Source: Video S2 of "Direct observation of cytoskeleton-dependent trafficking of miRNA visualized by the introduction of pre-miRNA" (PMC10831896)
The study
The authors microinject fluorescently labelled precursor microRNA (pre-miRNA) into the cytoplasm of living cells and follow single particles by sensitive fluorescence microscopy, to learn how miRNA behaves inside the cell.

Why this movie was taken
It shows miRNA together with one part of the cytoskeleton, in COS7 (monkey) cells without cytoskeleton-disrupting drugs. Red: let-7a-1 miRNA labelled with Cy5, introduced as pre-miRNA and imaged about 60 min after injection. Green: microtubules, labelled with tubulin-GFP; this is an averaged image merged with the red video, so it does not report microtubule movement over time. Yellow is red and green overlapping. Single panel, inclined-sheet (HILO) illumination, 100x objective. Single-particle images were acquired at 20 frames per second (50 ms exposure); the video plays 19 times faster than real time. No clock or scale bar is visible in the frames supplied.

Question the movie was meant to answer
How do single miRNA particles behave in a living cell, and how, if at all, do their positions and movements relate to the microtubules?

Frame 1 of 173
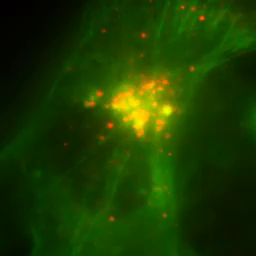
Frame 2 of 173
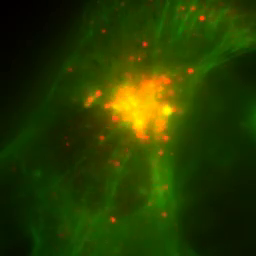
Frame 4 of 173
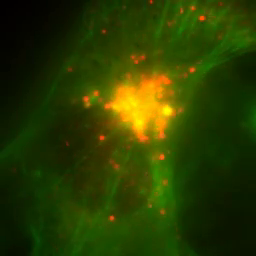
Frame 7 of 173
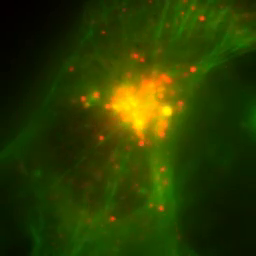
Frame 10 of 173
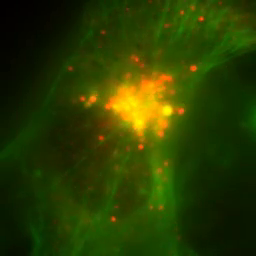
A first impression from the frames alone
Several let-7a particles, widely separated in time, appear to use the same inward corridor and stop at the same place. Frames: a particle above the cluster moves inward at the start (frames 1-4) and joins the small group there. The shuttling particle comes down nearly the same lane around frames 30-46 and stops beside that group. A third particle enters at the top and makes the longest straight run of the movie (about frames 141-153), then stalls near the same zone. The notes record the overlap of the second and third routes, but not that the first approach and the shared stopping zone fit the same pattern. Inference: a long-lived single microtubule too faint for the averaged tubulin map, an ER or actin-lined channel, or a cytoplasmic gap could guide particles to a capture site short of the cluster. Established knowledge: long-lived stabilized microtubules can carry repeated traffic.

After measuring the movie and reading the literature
Two RNA particles share only part of a route
In one cell, two of three bright microRNA particles ran inward along nearly the same short stretch of cytoplasm about 110 movie frames apart, but the three stopped in three different places, so the movie does not show a shared docking site, and the shared stretch could be chance.

Two tests the claim needs cannot be run on this movie: full-rate tracking and imaging of single filaments. The test that could be run, lane re-use against randomised tracks, did not support it.

The finding says three let-7a particles, far apart in time, come down one corridor and stop at one place. In this one cell, 2 of 3 share part of a route, and there is no common fixed stop.

The first moves from (143,35) to about (142,57) in frames 1-4 and joins a small group. The second comes down in frames 28-46 but is a shuttler: it had entered further right, left through the top, and reverses once more before moving sideways to the group. The third enters near frame 140 and runs to (134,51) by frame 149.

The third lies on average 2.1 px from the second's inward leg; the first is never within 3 px of the third. End points lie 8 to 24 px apart. The group itself moves about 15 px between the first two arrivals, and the third particle passes it and creeps on inward. Drift is too small to matter. Others here travel both ways.

Is the overlap more than chance? The chosen pair alone gives 2-4%, but it was picked afterwards. Corrected for that, a best pair this long arises in 11-35% of randomised sets. Against my reading, this is the longest overlap of all, and 5 of the 7 longest lie in this area; the test finds six planted copies but two or four only marginally. One re-used track therefore stays possible, about one in four.

Straight runs are frequent in both untreated cells opened and rare in the one cell with actin and microtubules both disrupted, at similar spot brightness, as the authors report. That supports cytoskeletal transport but not which filament. The averaged tubulin image shows no ridge on the lane and cannot resolve single filaments, so microtubule and motor are inferred.

Figure 3C shows this cell and draws what appears to be the second particle's route; Figure S6 shows radiating tracks for other miRNAs. Neither lane re-use nor a capture site is mentioned in the passages read. Repeated movement on a subset of stable microtubules in COS cells is known for Kinesin-1 (PMC2749942), and pausing and reversal at intersections for endolysosomes (PMC5482975).

Verdict: a two-particle partial overlap, no shared stop, a known kind of behaviour. Low interest.

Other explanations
1. One persistent microtubule or thin bundle re-used by B and C, without a capture site: about 25%. For: 1.3 px median overlap about 110 frames apart, longest of all pairs, more overlaps nearby; re-used tracks are known in COS cells (PMC2749942). Against: corrected P 0.11-0.35; no tubulin ridge.
2. Capture site short of the cluster: about 3%. For: A and B end in contact with group spots. Against: C does not; the stops differ; the group moves; B seems to leave again, to (144,43) by frame 59, with less certain identity.
3. ER- or actin-lined channel or cytoplasmic gap: about 2%; no marker. Against: B crosses sideways and reverses.
4. Artefact: unlikely for the particles. A display or keyframe jump at frame 1 to 2 and a faint ghost-like spot at A's old position in frame 3 exist, but A keeps moving through frames 2-4. Drift too small.

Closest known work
Nearest: PMC2749942 (opened, selected passages): in COS cells multiple individual Kinesin-1 motors move repeatedly on linear tracks, an acetylated subset of microtubules. Same: repeated use of few tracks. Differs: motors not miRNA, many events, track identified. Left as new: only a possible miRNA cargo, on 2 particles in 1 cell, not beyond chance. PMC10831896 (source, opened in passages): same cell and a B-like route; no re-use or stop in what I read. PMC5482975 (opened, selected passages): endolysosomes pass, pause, switch or reverse at microtubule intersections; other cargo, tracks resolved. PMC9998657 (search opening only): live marker for stable microtubules.

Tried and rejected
Automatic following lost fast steps, so A, B and C were read from detections and by eye. One script printed nothing, rerun. The first pair test cut B and C short and its 60% rule misses their partial overlap; replaced by a shared-length test corrected for picking the best pair. No tubulin enrichment on the lane. Not possible here: 20 Hz tracks, single-filament tubulin, ER or actin markers; real time between events (file frame rate not available).

